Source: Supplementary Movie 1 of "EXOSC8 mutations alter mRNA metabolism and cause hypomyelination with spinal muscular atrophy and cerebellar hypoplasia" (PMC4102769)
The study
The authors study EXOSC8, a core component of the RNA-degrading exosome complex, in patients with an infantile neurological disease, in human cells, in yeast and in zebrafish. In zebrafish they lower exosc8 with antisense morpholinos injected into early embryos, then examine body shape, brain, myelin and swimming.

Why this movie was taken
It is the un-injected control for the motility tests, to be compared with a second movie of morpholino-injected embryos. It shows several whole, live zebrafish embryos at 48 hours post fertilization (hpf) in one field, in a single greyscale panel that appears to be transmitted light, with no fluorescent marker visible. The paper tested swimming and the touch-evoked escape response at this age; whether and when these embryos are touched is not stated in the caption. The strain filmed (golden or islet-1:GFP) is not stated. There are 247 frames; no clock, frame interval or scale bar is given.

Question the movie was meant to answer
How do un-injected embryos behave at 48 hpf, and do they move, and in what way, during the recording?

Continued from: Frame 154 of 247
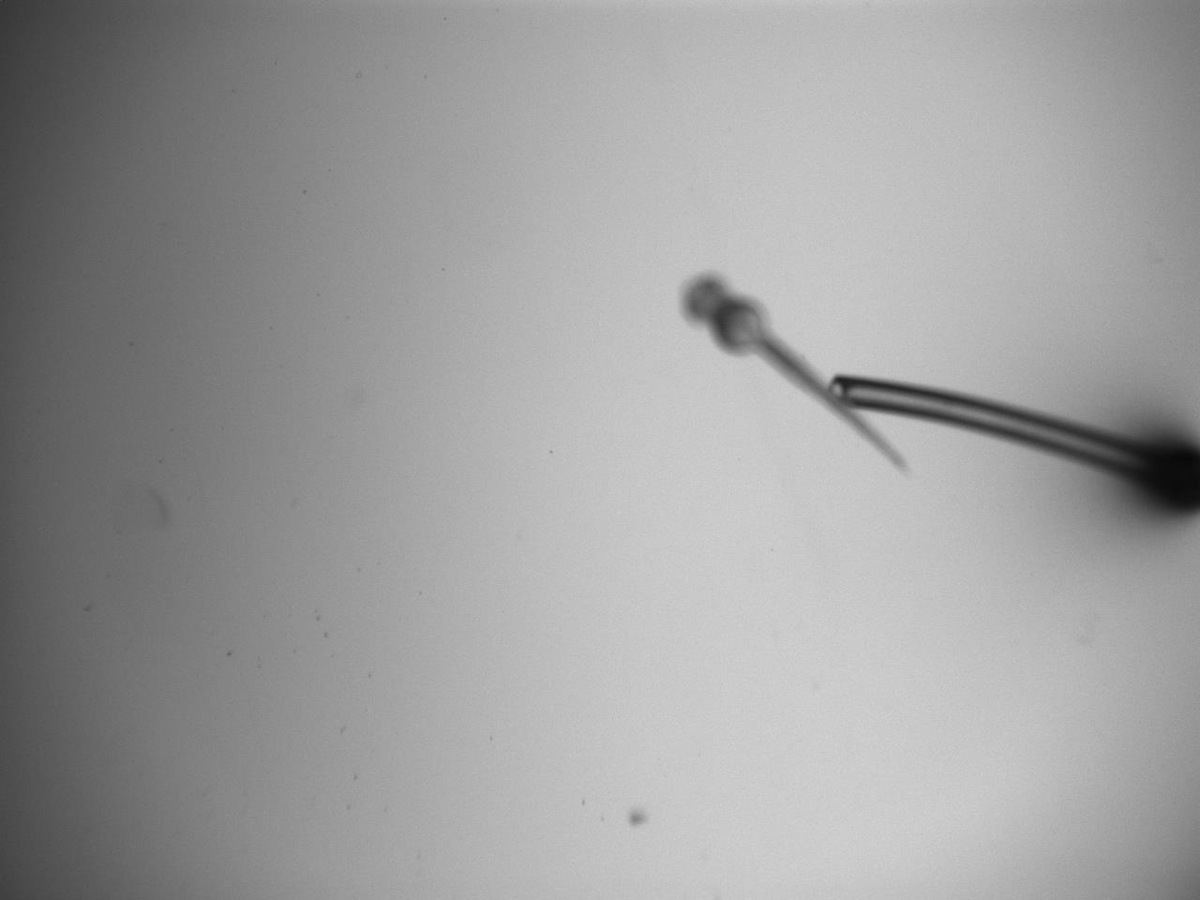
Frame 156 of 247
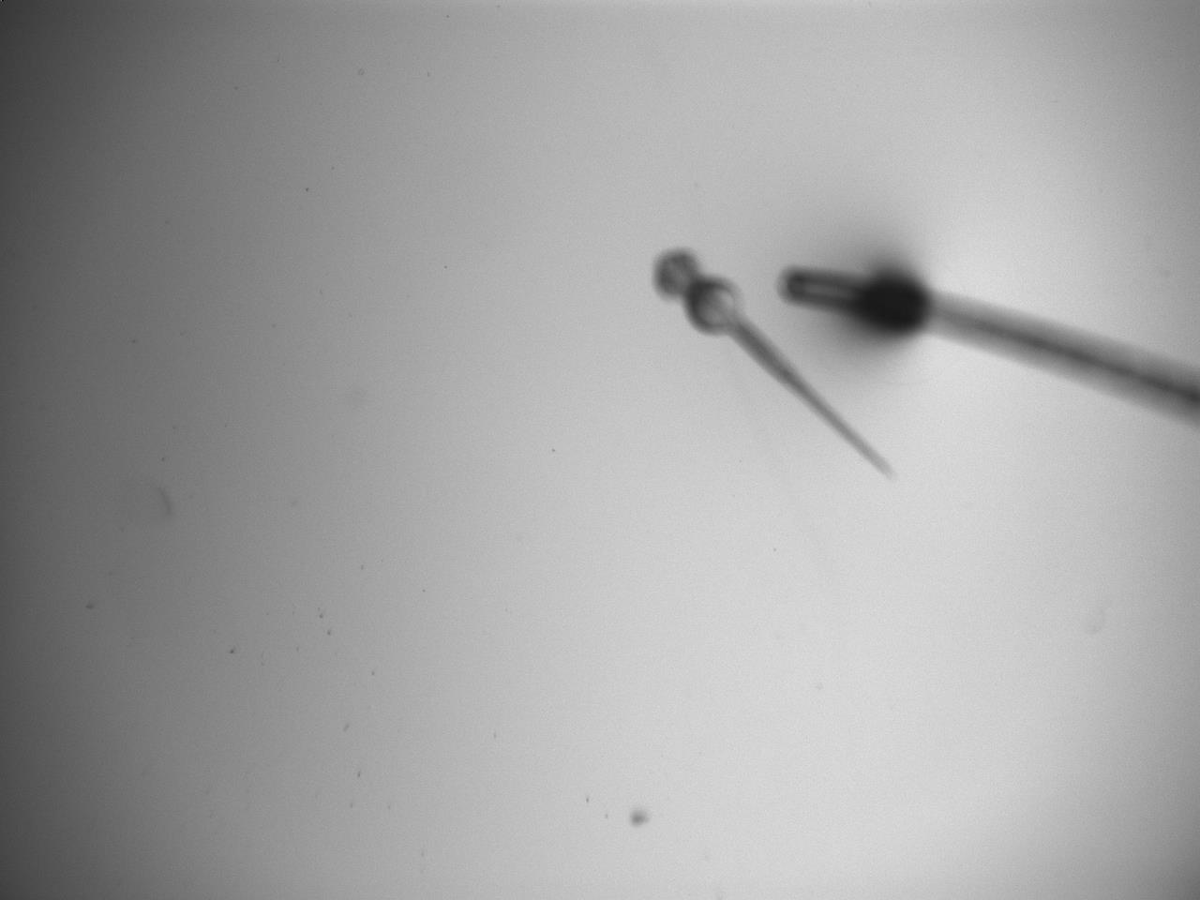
The touched embryo is drifting, not swimming hard: its trunk stays straight in three consecutive frames while it creeps head-first by roughly a tenth of a body length. After the bends just seen, this favours a glide or passive drift over a moment between alternating bends, though very fast tail beats could fall between frames. The swim circuit has probably gone quiet after its brief burst.

The probe has now left the trunk, so it cannot be pushing the fish directly, but it moved toward the head end and may be dragging water, and the fish, along with it. The embryo's projected length increases because its head advances while its tail tip barely moves, and its outline sharpens slightly. A stiff body cannot stretch this way, so it is probably levelling out from a tilt as it sinks. Unlike its three neighbours, it has not fled far, and the probe tip now lies beside its yolk without clear contact.

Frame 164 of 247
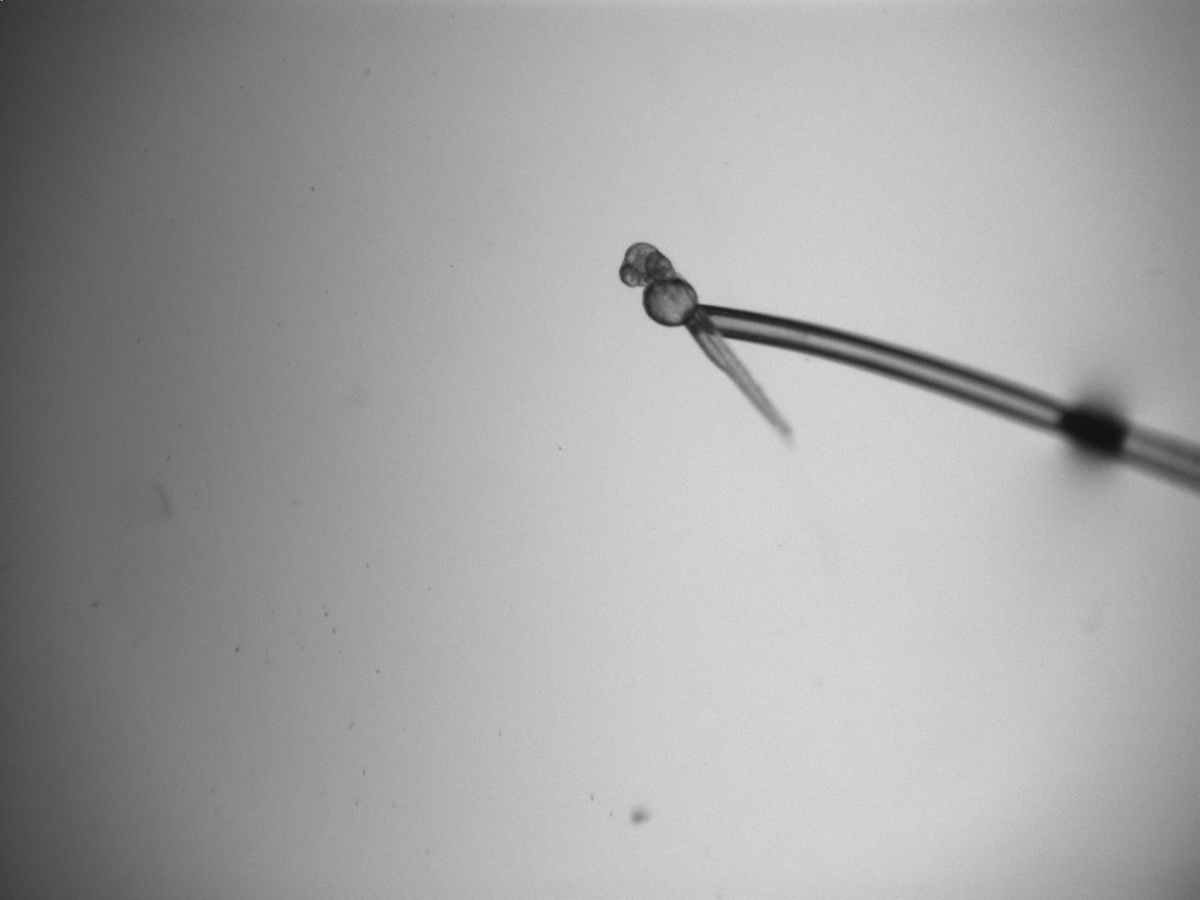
The embryo first settles passively, then meets the probe again without escaping so far. Before contact, its head and yolk stay nearly in place while its visible length falls by about 40%. The trunk remains straight, so the fish must be tipping steeply out of the image plane rather than bending. Its head and yolk sharpen while the tail tip stays blurred, so they have probably sunk toward the bottom with the tail raised, as expected for a front weighted by dense yolk.

The sharply focused probe then reaches the junction of yolk and trunk. The visible length partly recovers and the tail swings slightly, but no C-bend appears, so the probe is probably tilting the body passively. If it is deforming the skin, Rohon-Beard input has not yet triggered another swim. The touch may be too gentle or too recent, or the circuit may be briefly less responsive after the bout it has just produced.

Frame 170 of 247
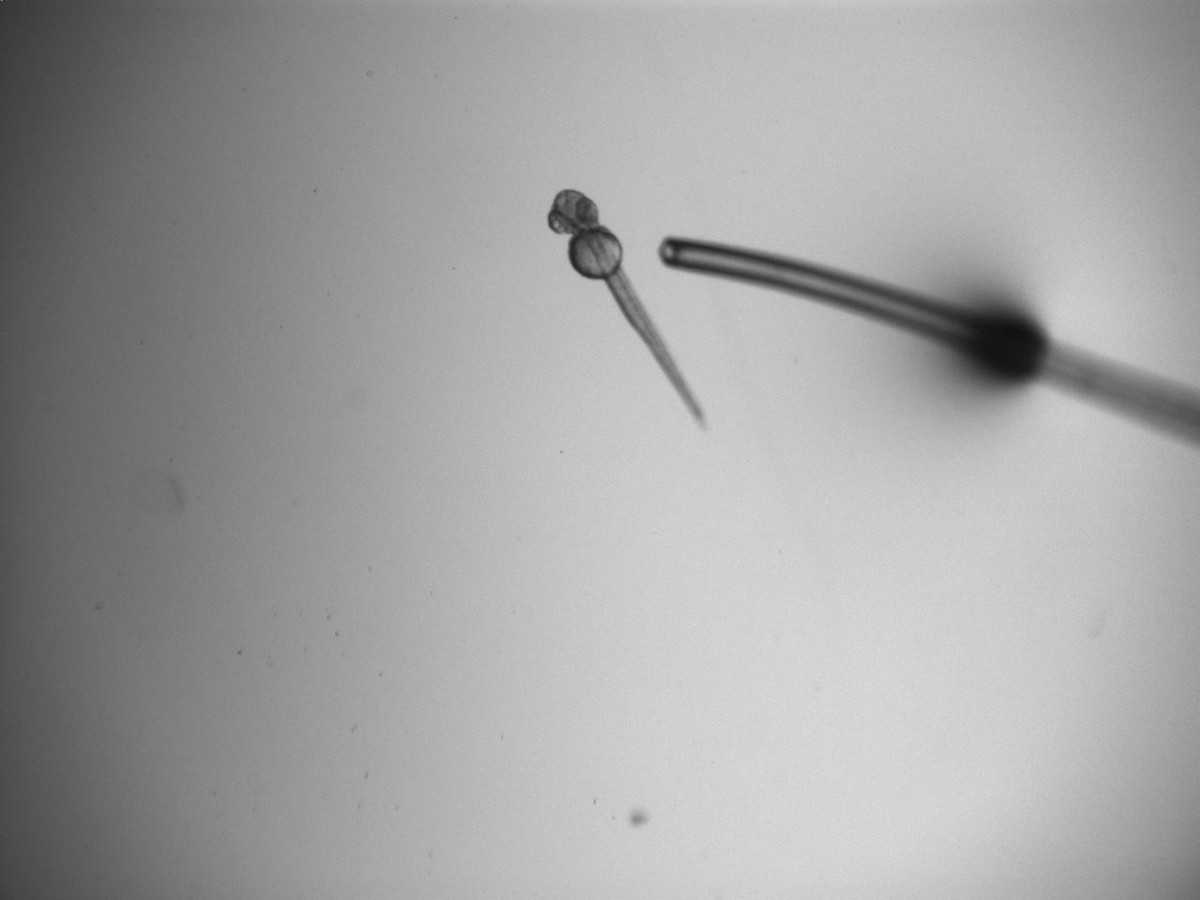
The last embryo is carried along by the probe rather than escaping: it travels head-first by less than half its visible length while the probe stays against or over the junction of yolk and trunk, and no C-bend or tail sweep appears. It rolls partly, exposing the trunk beside the yolk, then returns to a view with the trunk in line behind it. The probe has probably levered a nearly weightless body with little balance control.

Once the probe separates, the fish advances only a little more, which fits a passive drift in moved water better than active thrust. The tail also sharpens and visible length recovers slightly, so the tail is probably sinking as the steep tilt eases.

Sustained contact makes a touch that was too recent a weaker explanation. Slow pushing may deform the skin too gradually for Rohon-Beard firing, or the escape circuit may have habituated; very brief contractions between frames remain possible.

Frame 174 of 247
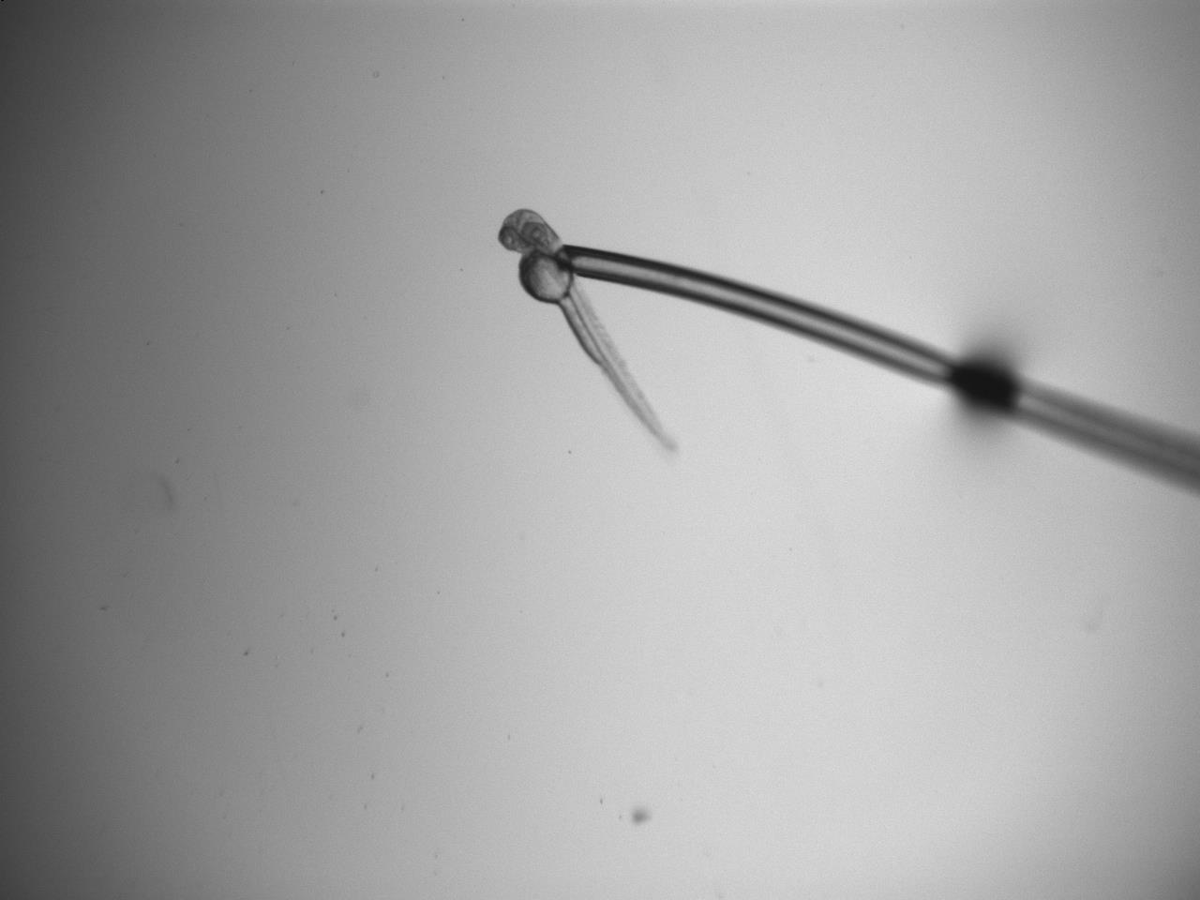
The last whole embryo is again moved passively at first, then takes a firmer touch without yet answering it. Before contact it only drifts, its straight trunk turning by a few degrees. In the final frame the probe tip reaches the junction of head and yolk, and the front of the fish shifts in the direction of the probe's stroke while the tail tip hardly moves. The body also rolls onto its side, bringing the yolk extension and fin fold into profile. A push at the front fits this better than muscle: a C-bend would sweep or foreshorten the tail, yet visible body length is nearly unchanged.

This contact is on a new site. Skin here is probably served by trigeminal or the most anterior Rohon-Beard endings, which in other zebrafish work can recruit Mauthner-type escapes. Because the push is quicker than the earlier ones, it tests habituation or slow skin deformation better. Contact has only just appeared, however, so a response may still follow.

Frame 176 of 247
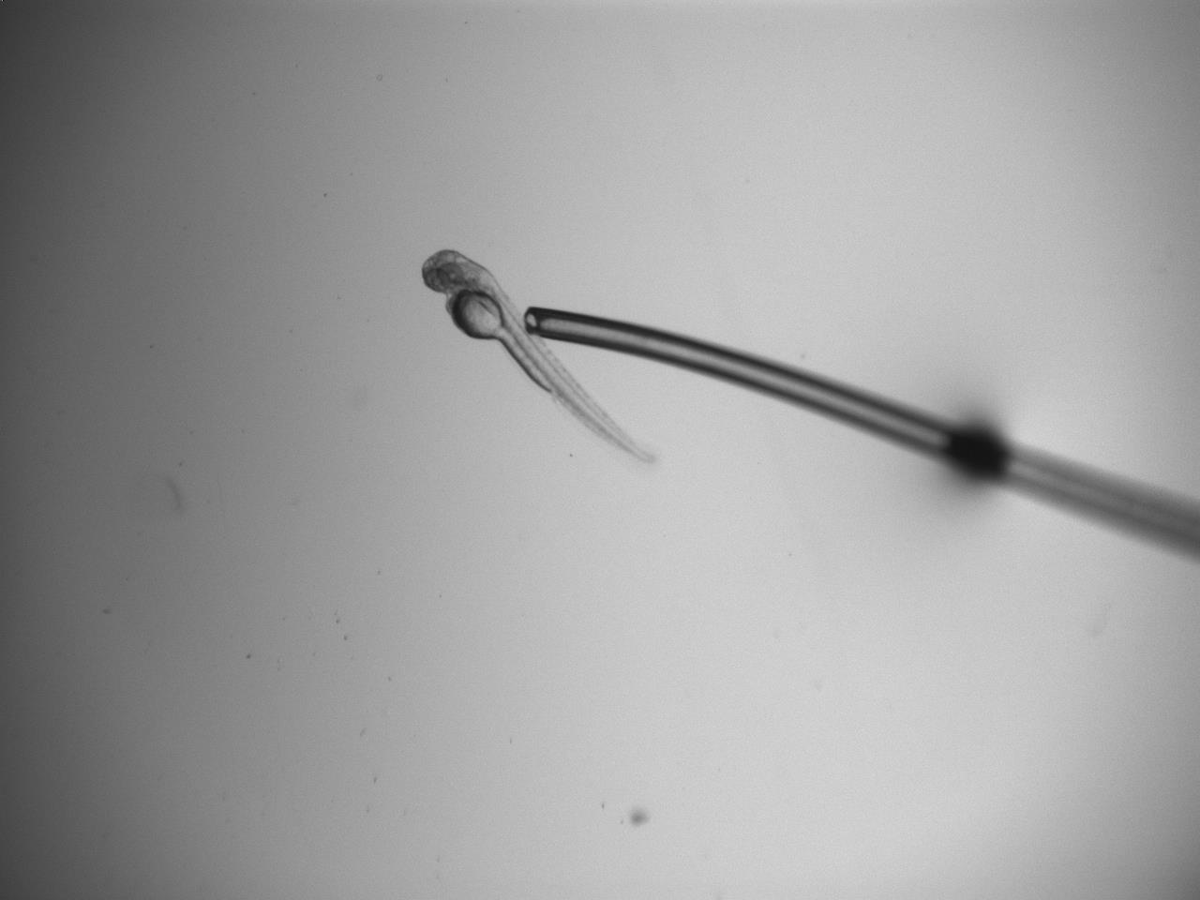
The last embryo still lets itself be pushed instead of escaping from the touch near its head. As the probe sweeps forward, head and yolk move with it by about a quarter of a body length while the tail tip hardly shifts, so the body pivots about its tail by roughly 13 degrees. Then the probe pulls back toward the trunk and head, yolk and tail drift together by less than a tenth of a body length, without further turning. That is passive coasting; a tail beat would change body shape. The trunk's slight curve is too shallow for a C-bend and could come from the push or the continuing roll onto its side.

This quicker push weakens the idea that only slow skin deformation had kept the sensory neurons quiet. Habituation or brief refractoriness remains plausible, but a free-floating fish may simply yield before its skin is dented enough. The probe tip now lies beside the trunk just behind the yolk, so a response may still follow.

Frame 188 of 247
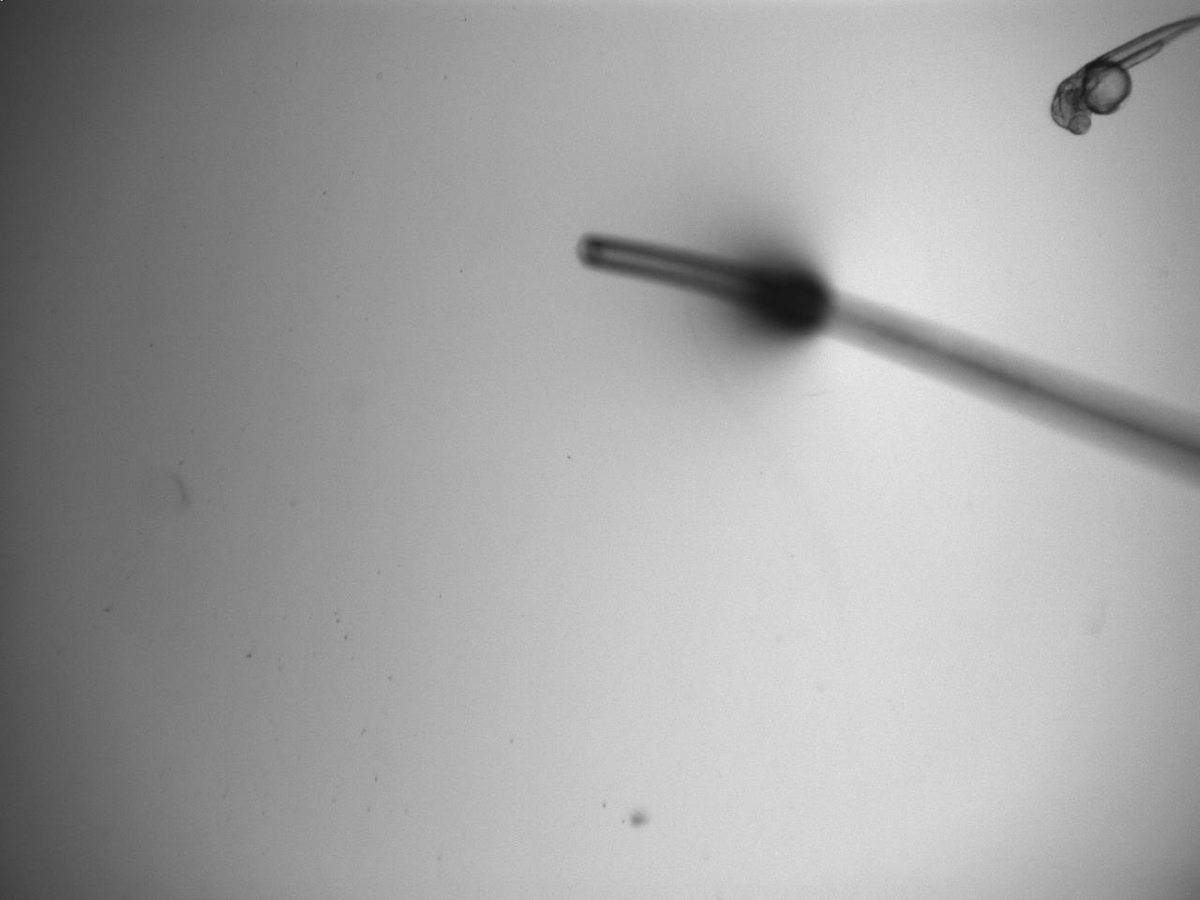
The last embryo's escape circuit fires again, and this second bout carries it clear away. The fish first rolls until its yolk lies in line with a straight trunk, then rests while the probe backs off and returns across the trunk just behind the yolk. One frame after that contact it has travelled about 1.2 body lengths, turned sharply and bent its trunk by roughly 100 degrees, blurred by speed while the probe stays sharp; one frame later it is passing another fish at the edge, and then it is gone. A passive push cannot produce that bend, so muscle on the concave side must be contracting strongly. Because the fish has already moved so far, this is probably a later swimming stroke rather than the first C-bend.

Trunk contact probably recruited Rohon-Beard neurons above threshold. The inaction since its first bout therefore reflected weak stimulation or temporary refractoriness, not a broken reflex.

Another embryo glides in head-first before this escape, then slows and rolls onto its side with a straight trunk. It may be an earlier escapee coasting, or a fish carried by stirred water. It does not flee when the escaping fish passes right alongside or over it, so the passing fish's wake was not enough to trigger it.

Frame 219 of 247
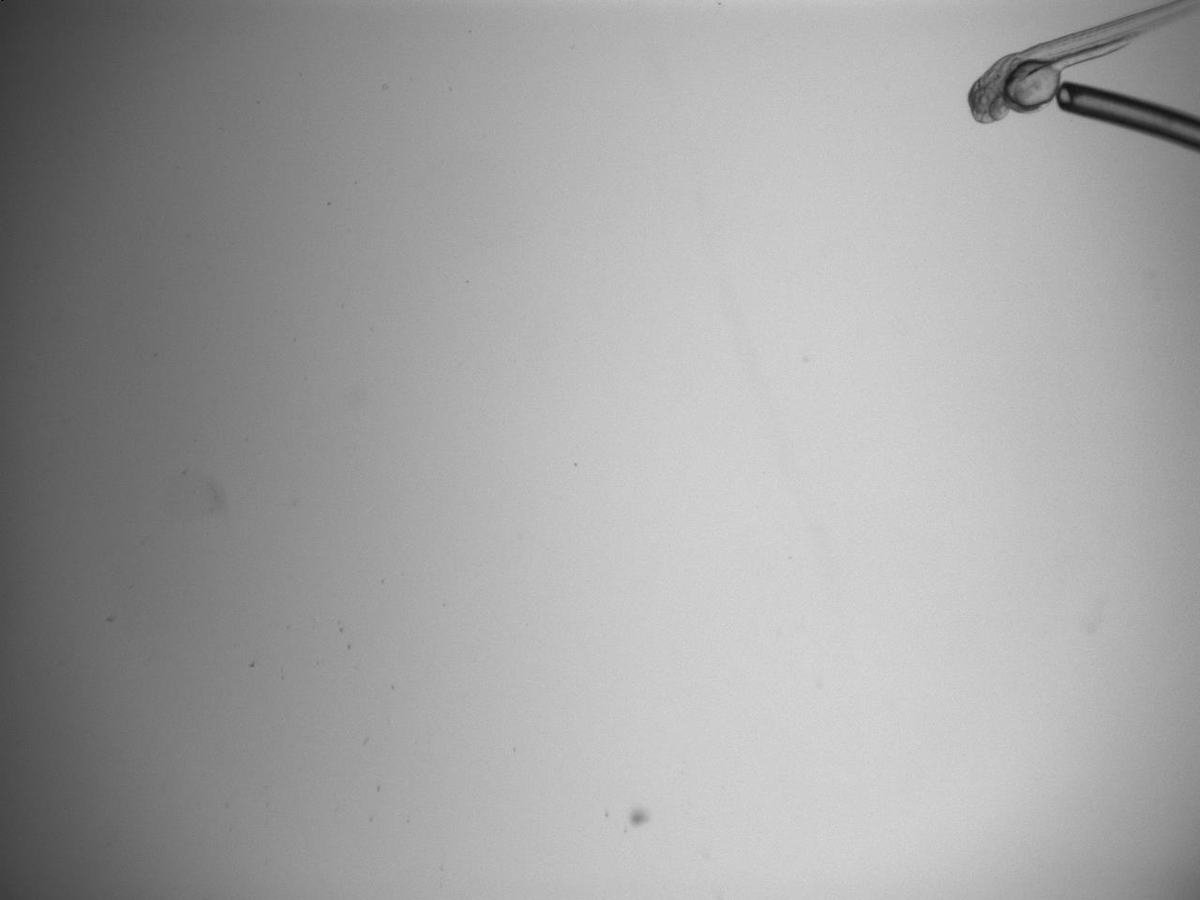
A swimming embryo crosses the field in this interval, showing sustained propulsion rather than a single twitch. It appears near the edge beyond which the probe tip lies, so an unseen touch probably launched it. It then covers about 1.1 to 1.2 body lengths per frame, on a nearly straight course, and leaves by the far side after three frames. Its tail is strongly curved to the same side in each of them, yet a fish held in that bend should circle. Tail beats to the other side therefore probably fall between frames. Which embryo this is cannot be told.

The visiting embryo does not join this swim. It rests on its side while the blurred probe shaft, above the water, passes over it, then drifts and rolls slightly as the probe is repositioned. Once the sharply focused tip reaches the rear of its yolk, embryo and probe advance head-first together by most of a yolk diameter. The trunk turns only a few degrees and shows no C-bend, though the tail's end lies out of view.

Gentle yolk contact may dent the sensory endings too little to recruit the swim circuits, and the soft yolk, which looks more oval, may absorb the push, although a roll could also change its outline. If this fish is an earlier escapee, brief refractoriness or habituation could add to that. A later response remains possible.

